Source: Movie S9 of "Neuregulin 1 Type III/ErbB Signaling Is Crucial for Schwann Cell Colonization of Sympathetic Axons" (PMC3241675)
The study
The authors explant superior cervical ganglia from mouse embryos onto collagen gels. With nerve growth factor (NGF), axons grow out into the gel and Schwann cells from the ganglion are found along them. They test how ErbB receptor signalling, cell division and cell death bear on Schwann cell behaviour.

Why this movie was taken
It is the aphidicolin condition (E17 explant), filmed from day 3 to day 4 in vitro with the drug added at day 3 in the presence of NGF. Aphidicolin blocks DNA polymerases and is used to stop cell division. Companion movies show an untreated control and an ErbB inhibitor. Single greyscale panel, apparently transmitted light, no fluorescent marker; mouse strain not stated for this movie. 10 min between frames, 89 frames (about 15 h if all are kept); no clock. Scale bar 100 µm. White arrow-like marks are drawn on the first frame; the caption does not explain them.

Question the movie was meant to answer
How do Schwann cells along sympathetic axons behave over time when cell division is blocked?

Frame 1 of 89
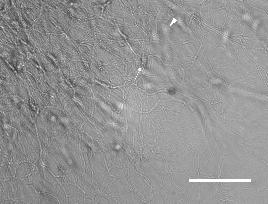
Sympathetic neurons in the superior cervical ganglion are extending axons into collagen, sustained by NGF acting through TrkA, and the axons serve as tracks for Schwann cells leaving the explant. From other work, axonal neuregulin-1 acts through ErbB2/ErbB3 on Schwann cells to support their division, survival and migration, so these behaviours are normally entangled. Aphidicolin separates out one of them: it stalls DNA replication, while the actin and microtubule machinery for crawling should stay intact. If migration needs no new cells, Schwann cells should keep moving; cells already past S phase could still divide early on, and prolonged replication stress could kill some.

At the start, the outgrowth is well established. A dense mesh of fine axons, presumably on the ganglion side, thins to sparse fibres in nearly bare gel. Slender bipolar cells, tens of micrometres long with tapering processes, lie mostly parallel to the axons, as expected of Schwann cells using them as guides. Without a marker, some could be fibroblasts, especially the broader, out-of-focus cells beyond the dense mesh. One compact, dark, rounded body sits on a thin process there; it could be a contracted, dying or mitotic cell. A single frame cannot show movement, division or the drug's effect.

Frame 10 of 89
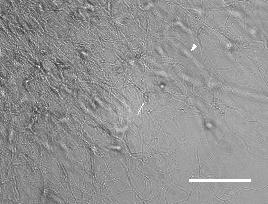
Individual cells keep crawling outward along the axon mesh during the first 90 minutes in aphidicolin, so the migration machinery is working. The authors' two marks recur and each appears to follow a cell: both cells travel roughly 50 to 60 µm away from the dense mesh, about 35 to 40 µm/h. Their progress is uneven. The cell nearer the mesh covers about 25 µm in half an hour, almost pauses, then advances again. Such stop-and-go movement probably reflects a leading process gripping the axon before actomyosin pulls the nucleus forward, but these steps are not resolved here.

The dark rounded body seen at the start briefly elongates and shifts about 15 to 20 µm back toward the mesh, making an inert dead cell less likely. Farther out, a slender cell shortens into a compact body; this could be nuclear advance, mitotic rounding or early death. No division is clearly seen, but 90 minutes is too short to credit that to the drug.

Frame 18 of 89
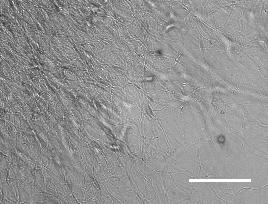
Schwann cell-like cells remain motile toward the end of the third hour, and they move in both directions along the axons. The dark body noted from the start stretches into a short spindle and slides about 25 µm back toward the dense mesh over 80 minutes, so it is very probably a living, migrating cell. The compact cell in sparse gel advances about 30 µm outward in steps with pauses, drawing away from a thin trailing process. It does not split while rounded and travelling, which favours a migrating soma over mitosis.

The two cells followed by the marks also progress outward; the one farther out does most of its travel in the first half hour. Another cell rounds up and darkens near the mesh edge late on; contraction, mitotic entry, early death or a focus shift could each explain it.

I see no clear division. That fits a replication block but does not prove one. Polarity probably reverses locally through cell contacts and traction on axons, without requiring a cell cycle.

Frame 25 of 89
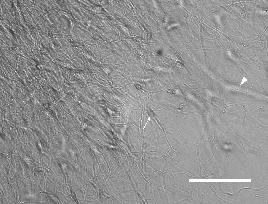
Cells still advance along axons in the fourth hour, but neighbours follow very different timetables. The far marked cell slides about 45 µm outward in an hour, its soma moving along a long process already extended into sparse gel. Its earlier slowdown was therefore a pause. The near marked cell barely shifts its soma while its thin outward process persists. Probably traction and adhesion along each axon, more than any shared effect of the drug, decide when a nucleus is pulled forward.

The compact cell in sparse gel moves another 15 µm outward without splitting, and its changing contrast is partly focus. The spindle near the mesh lengthens mesh-ward and ends as two adjoining profiles, either one stretched cell, two overlapping cells or, less likely, a division.

The dark cell at the mesh edge stays round and stationary for 70 minutes. Aphidicolin arrests cells in S phase rather than mitosis, so early death or prolonged contraction seems likelier, though no fragmentation is visible.

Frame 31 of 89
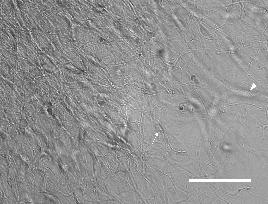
Cells keep trading places between pausing and advancing, now five hours into aphidicolin. The near marked cell, which had stalled, moves about 30 µm outward, mostly in the first half hour, while its leading process stays ahead of it and bends into barer gel. The far marked cell gains about 20 µm, then stalls from about four and a half hours. Each nucleus probably advances when its own process gains enough traction on axons or collagen.

Compaction looks reversible in at least one cell: a short, bright cell beyond the mesh re-extends into a slender spindle parallel to the axons. Two broader neighbours meet in a Y, and one soma slides about 30 µm outward without an obvious split. Another cell travels a similar distance from the mesh edge and ends more compact.

The round, dark cell at the mesh edge remains in place for another hour without visible fragmentation, so early death or prolonged contraction stays open. No clear division is seen, but migration continues.

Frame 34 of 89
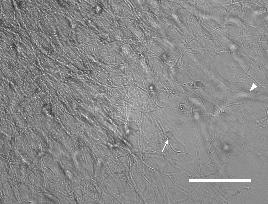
Schwann cell-like cells still move their somata along processes already laid down, with aphidicolin now on board for about five and a half hours. The near marked cell's soma gains roughly 20 µm outward while its bent leading process barely lengthens, so the nucleus is catching up. The far marked soma stays stalled. A small rounded soma beyond the mesh slides about 15 µm outward from a dark, compact body that stays put; the two were already separate before this interval and the dark body has barely moved, so overlapping neighbours are likelier than fresh daughters.

Outgrowth is not uniformly forward: a fine process beside the Y-shaped contact pulls its tip back by roughly 20 µm in successive steps, while the pale soma at its base edges outward. It is probably that cell's leading process losing grip, with actomyosin drawing it in, though an axon is possible.

Two other cells round up, one near the mesh edge and one within the mesh; neither visibly divides. The previously stationary round cell at the mesh edge pales and shifts slightly outward, weakening the case for its death, although focus contributes.

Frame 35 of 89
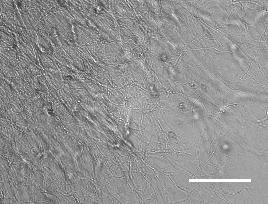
Over these ten minutes the Schwann cell-like cells mostly hold position, as expected if each soma advances in bursts separated by pauses. The far marked cell stays stalled, and the rounded soma beyond the mesh and the compact cell in sparse gel barely move, with neither splitting. The fine process beside the Y-shaped contact keeps its tip in place, so its retraction has at least paused, perhaps because it has regained adhesion.

The near marked cell's soma now looks like a faint, rounded outline, and its outward process is harder to trace. This could be the start of contraction, but the whole field was briefly dimmer in the previous frame and has now recovered, so I would not call it rounding or withdrawal yet. Several dark bodies also pale, which cannot be read as recovery or death for the same reason. So short an interval adds no evidence about aphidicolin.

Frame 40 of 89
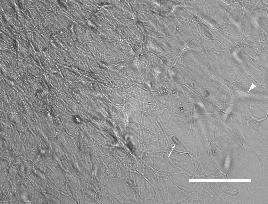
The Schwann cell-like cells resume moving over these 50 minutes, about six and a half hours into aphidicolin, and shape and travel change together. The compact cell in sparse gel pauses briefly, then moves about 25 µm outward while stretching into a short rod without splitting. Its roundness was therefore probably a phase of locomotion, not lasting mitotic arrest or death; regained adhesion along a fibre would let it pull out straight again.

The near marked soma creeps about 10 µm outward as a compact oval, with fibres still running ahead of it, so the previous frame's faint outline did not mark a collapse. The far marked cell stays stalled. Its neighbour's soma has slid outward to where the fine process retracted, and a broad limb from it now reaches the far cell's trailing side. That limb forms about six hours in, more than an hour after the stall began, so it probably did not cause the stall, though it may prolong it.

Within the mesh, a dark spindle contracts in place into a compact body. That could be a migratory pause, mitotic entry or early death; no daughters or fragments are visible.

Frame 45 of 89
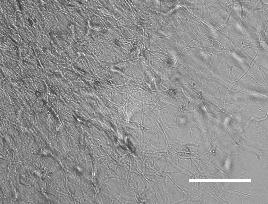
The Schwann cell-like cells go through another round of contracting and stretching out, now past seven hours in aphidicolin. Within the mesh, the dark spindle that had balled up re-extends within 10 to 20 minutes, pointing outward, but is shortening into a compact body again by the end. Its first compaction was most likely a pause and not mitosis or death, and its renewed grip was brief.

The Y-shaped contact comes apart. The far marked cell, stalled since about four and a half hours, straightens and slides about 20 µm outward, mostly in the last 20 minutes, while its neighbour's broad limb shortens into a compact body. Losing that contact may have freed the far cell, or repulsion between the two may have parted them; the frames show only that the two changes overlap. The near marked soma creeps outward, then loses its oval outline; a darker profile about 20 µm ahead is probably the same cell after a jump.

Two compact bodies newly appear, one in the mesh and one at its edge; contraction or a move into focus could explain them. I see no clear division.

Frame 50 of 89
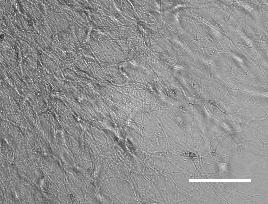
The Schwann cell-like cells keep cycling between compact and stretched shapes just over eight hours into aphidicolin, without agreeing on timing. The near marked cell settles into a dark, compact soma and gains less than 10 µm; the mark now points to this profile, supporting the earlier inference that it had jumped ahead. The far marked cell carries its soma to the edge of the field, leaving mainly its slender trailing part in view.

The spindle within the mesh stays balled up for about half an hour, then begins to draw out a second time, again without daughters. The compact body at the mesh edge moves about 20 µm outward and loses its dark, rounded look, which favours a migratory phase over death. Farther out, a rounded soma pulls into an outward-pointing spindle, mostly in the last ten minutes, whereas the rod-shaped cell in sparse gel rounds up and slips slightly back. Probably each soma contracts when its front loses grip and lengthens once adhesion returns. I see no clear division; continued travel shows that motility persists under the drug.

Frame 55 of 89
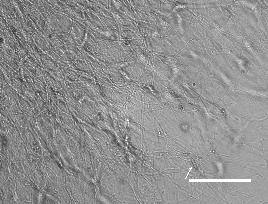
Nine hours into aphidicolin, the Schwann cell-like cells still go from compaction back to spreading, and some travel fast. The clearest traveller is a pale, slender soma beyond the mesh that slides about 30 µm outward, mostly in the second half of the interval, while staying stretched along the fibres. The near marked cell stays dark and compact for about half an hour, then elongates over the last 20 minutes into a paler, drawn-out profile roughly 15 µm ahead, turned more obliquely across the fibres. It leaves no visible daughter or fragments, so its compaction was most likely a migratory pause. Regained adhesion, perhaps on a different fibre, could explain the turn.

Another slender cell does the reverse: its soma moves about 20 µm outward, mostly in the first half hour, and ends as a small dark body on a long thin process. At the mesh edge, the paired dark profiles stretch and spread outward; they could be two sliding neighbours, so I would not call them a division.

A dark, round body appears within the mesh in the last 20 minutes. Contraction, early death, mitotic entry or a move into focus could each explain it.

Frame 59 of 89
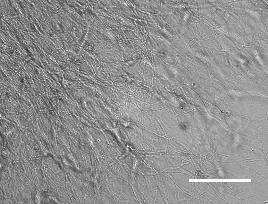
The Schwann cell-like cells still travel in a compact form as well as a stretched one, nearly ten hours into aphidicolin. The near marked cell balls up again within ten minutes, then creeps about 10 to 15 µm outward as a dark, rounded soma. Its elongation was therefore transient, and my suggestion of newly regained adhesion needs softening: its front probably gripped only briefly.

A dark, round body deep in the mesh also moves about 20 µm outward, then loses its sharp outline in the last ten minutes. Directed travel favours a live migrating cell, though defocus could add to the fading. Beyond the mesh, a slender soma slides about 25 to 30 µm outward, mostly in the first half hour, past a compact neighbour that barely moves.

The paired profiles at the mesh edge open into a branched group with a paler soma on its outward side. Neighbours sliding apart would explain this, but overlap hides their origin, so it neither shows nor excludes a division.

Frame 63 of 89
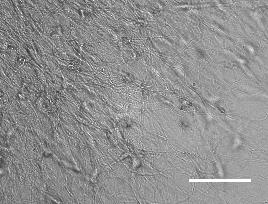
The Schwann cell-like cells continue to reshape and reposition just over ten hours into aphidicolin, though not all in the same direction. At the mesh edge, the branched group reorganises: its long, dark inner profile fades, while the paler soma on the outward side settles into an arched, compact body with several processes. A cell gathering itself at its leading end or neighbours separating could explain this, and overlap still hides which.

Far out in sparse gel, a slender cell holds its shape for 20 minutes, then within ten minutes apparently shortens into a round, bright soma about 20 µm back toward the ganglion, probably because its front lost grip. Its neighbour stays in place and shows a long outward process. Another cell beyond the mesh remains round for the whole interval, and a similar dark body newly appears nearby; contraction or focus could explain the latter.

A dark, granular patch within the mesh comes and goes, too indistinct to call death. No cell clearly divides.

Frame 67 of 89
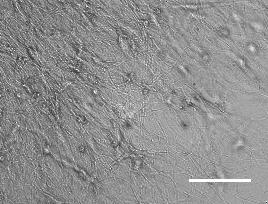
Schwann cell-like cells go on contracting and creeping outward at about eleven hours into aphidicolin. Beyond the mesh, a slender cell appears to round up between 10 and 20 minutes into the interval, about 10 to 15 µm farther out, and stays round without splitting. Cells past S phase when the drug arrived should mostly have divided by now, so, if the block holds, contraction after lost grip is likelier than mitosis. The previously rounded soma nearby also remains round and nearly still, making a longer pause or early death possible.

A pale soma within the upper mesh moves 10 to 15 µm outward over the last half hour while broadening into an oval. The compact soma at the end of a long process does the opposite, becoming part of a thicker spindle reaching back toward the mesh, perhaps with an overlapping neighbour. The arched cell at the mesh edge keeps its position and processes, so its gathering has settled into a pause. I see no clear division or fragmentation.

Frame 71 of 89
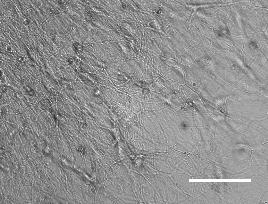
Several Schwann cell-like cells come out of compaction and spread again, nearly twelve hours into aphidicolin. In sparse gel, a rounded cell flattens into an arched body with a process, mostly in the last 20 minutes, while the short, bright soma of another draws out into a slender spindle. A third, nearer the mesh, elongates only in the last ten minutes. None resolves into two daughters, so these contractions were more probably pauses in crawling than mitoses, with renewed grip allowing the front to stretch out.

Two cells farther out stay round and nearly still. One turns from bright to dark, which a focus change can explain, so that is not evidence of death; a long pause or early death both remain possible.

Deeper in, a spindle's soma slides about 15 µm outward along its long process. Two compact bodies, one in the mesh and one at its edge, fade from view; spreading, departure or defocus could account for this, and no fragments are visible.

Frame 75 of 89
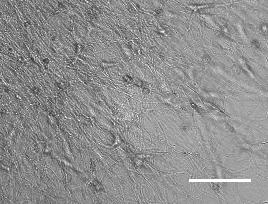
The Schwann cell-like cells keep alternating stretching and compaction beyond twelve hours in aphidicolin, and one long rounding may be ending. Of the two far cells that had stayed round, one loses its round outline and a spindle along the fibres takes its place. This would fit a long pause rather than early death, but a pale soma slides up behind it from the ganglion side, so overlap leaves the recovery probable and not certain. The other remains round and nearly still.

At the mesh edge, the spindle that had been sliding outward gains about another 15 µm, then gathers its leading end into a dark, compact body. Beyond the mesh, a branched cell becomes a short, outward-pointing spindle, perhaps because it has released its side contacts and its front now pulls along one fibre. The arched cell in sparse gel keeps flattening, leaving mainly thin processes.

Two neighbours darken and end almost touching, but they were already separate bodies, so this is not a division. A round body in bare gel, fixed in place for more than three hours, pales without moving; defocus can explain the paling, and its stillness makes it a candidate for a dead or detached cell. No clear division or fragmentation appears.

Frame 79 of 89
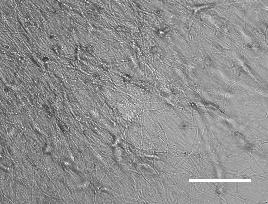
Thirteen hours into aphidicolin, the Schwann cell-like cells still switch readily between contracted and extended forms. The compact leading body at the mesh edge keeps its shape for about ten minutes, then flattens into a short spindle with fine processes, so its rounding was another pause, most likely ended by renewed grip. The flattened cell in sparse gel does the reverse: its thin processes gather into a small dark body, mostly within 20 to 30 minutes. A slender soma behind it advances roughly 15 µm toward it, so the two end close together as converging neighbours and not as daughters.

Nearer the mesh, a cell loses its curved side process and a pale oval appears on its outward side. Releasing that contact may have let its soma slide on, but a neighbour emerging from beneath it is possible. An adjacent branched group opens into two slender profiles; overlap hides whether they began as one cell.

The earlier pair of dark neighbours pales without merging or fragmenting. I see no clear division.

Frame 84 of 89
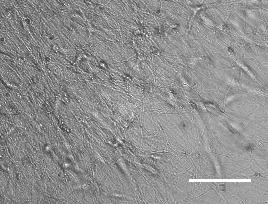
Nearly fourteen hours into aphidicolin, the Schwann cell-like cells are still pulling their somata forward. The pale oval beyond the mesh edge slides about 20 µm outward, mostly in the first half hour, and draws out into a spindle. A compact body remains at its starting point, so a neighbour emerging from an overlap is now likelier than one cell simply letting go; an earlier division remains possible. Another soma near the mesh edge advances about 25 µm and loses its dark, contracted look as it stretches.

One event bears on the block itself. Toward the sparse gel, a compact cell with a bright centre widens, and within about 30 minutes two dark bodies lie roughly 25 µm apart where there was one. The second first shows as a dark spot away from the first, so a neighbour coming into focus is likelier, but a division cannot be excluded.

Deeper in the mesh, a cell gathers into a dark, round body around 30 to 40 minutes into the interval. Farther out, a small dark body appears behind a stationary spindle and creeps outward toward it, so the two are probably neighbours on the same track. The converging pair in sparse gel stays separate, its front member still compact. No fragmentation is visible, and motility continues without a confirmed new cell.

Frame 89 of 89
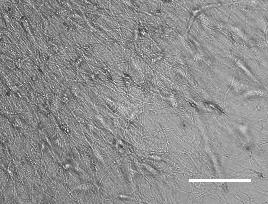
At the end of about 14.7 hours of recording in aphidicolin, the Schwann cell-like cells are still crawling and reshaping. Beyond the mesh, a pale soma pulls away outward by about 35 µm in 50 minutes, a burst as fast as any in the first hours. The cell that had rounded up deep in the mesh slides about 15 to 20 µm outward and draws into a spindle along the fibres, so its rounding was most likely another migratory pause. Farther out, a branched cell lengthens one thin process by roughly 20 µm while its soma stays put, probably by protrusion before any pull on the nucleus.

Not every compact cell recovers. In the converging pair, the rear soma closes in by about 15 µm and shortens, but the front member stays dark, compact and still, as it has for nearly two hours. The round body in bare gel has not moved or re-extended for almost six hours, so prolonged arrest, detachment or death fits it better than a pause.

Across the film I could confirm no division, yet many cells repeatedly advanced, paused and recovered from compaction. Migration along sympathetic axons therefore appears not to need ongoing cell division, although overlap could hide rare divisions, and the film alone cannot show that the block was complete.

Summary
Sympathetic axons, sustained by NGF, provide tracks on which Schwann cell-like cells leave the ganglion. Many cells extend thin processes and advance their somata in bursts; actomyosin and axon adhesion probably supply the force and grip, but neither is visible. In the first 1.5 h of aphidicolin, both marked cells moved about 50–60 µm outward, while another cell slid back toward the ganglion by about 3 h. Between 4 and 8 h neighbours stalled and restarted independently: the far marked cell stalled at about 4.5 h, was touched by a neighbour's limb from about 6 h, and advanced as that contact opened at about 7 h, reaching the field edge by 8 h. From 8 to 14.7 h cells repeatedly balled up and stretched out, many resuming travel without visible daughters; a soma in the last 50 minutes still covered about 35 µm. Not all recovered: one body near the mesh edge stayed round for about three hours before it could no longer be followed clearly, and one in bare gel stayed round and fixed for almost the last six hours. I confirmed no division and no fragmentation, although overlap and defocus hid some cells' origins and fates.

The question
With division pharmacologically blocked, Schwann cell-like cells remain motile along the axons, mostly outward but sometimes backward, with pauses and often reversible contraction. The movie answers this partly. Frames 1–10 show sustained travel of the marked cells, frames 40–43 a balled-up cell re-extending before it balls up and stretches again, and frames 84–89 a rounded cell resuming travel late in treatment. Net travel of the two marked cells was about 20 and 24 µm/h over 7.5–8.5 h. The marked cell in the untreated E17 companion covered about 23 µm/h, with its own pause of about 1.5 h, if it was filmed at the same interval. So stop-and-go travel is not peculiar to the drug, though this compares only three chosen cells. Migration therefore appears not to need ongoing division in cells that have already left the ganglion. Timing matters: in the same kind of explant, aphidicolin given from explantation left hardly any Schwann cells on the axons, suggesting that an initial pool must first be made (PMC3445819). The film cannot prove that the block was complete: no proliferation marker is shown, paired profiles in frames 25, 59 and 83–85 remain ambiguous, and cell identity is inferred from shape. Effects on survival, and ErbB's role, need other data.

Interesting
1. Rounding is often a reversible phase of migration. Cells may contract on losing grip and stretch on regaining it. I am fairly sure of the reversibility in several cells, unsure of the cause, and the long-fixed round body shows that some rounding may be arrest or death. Imaging labelled Schwann cells with nuclear, actin and adhesion reporters, with myosin II inhibition, would test it; mitotic and death markers would separate the outcomes.

2. Cells travel both ways on what look like shared axon tracks. Local contacts may override any outward cue. I am confident in the backward movement of the dark cell by frame 18, less so that it used the same axons as its outward-moving neighbours. Labelling axons and cells separately, then tracking reversals under uniform or graded neuregulin, would test this.

3. The far marked cell advanced as its contact with a neighbour came apart (frames 43–46). The contact formed more than an hour after the cell had stalled, so it probably did not start the stall; it may have prolonged it, or the two cells may have repelled each other. Cultured Schwann cells show contact inhibition of locomotion, and N-cadherin serves both their adhesion and this repulsion (PMC11052573), so blocking N-cadherin alone would not tell the two apart. Laser-cutting such contacts, compared with blocking Slit2/Slit3 repulsion, would. This is one case, so confidence is low.

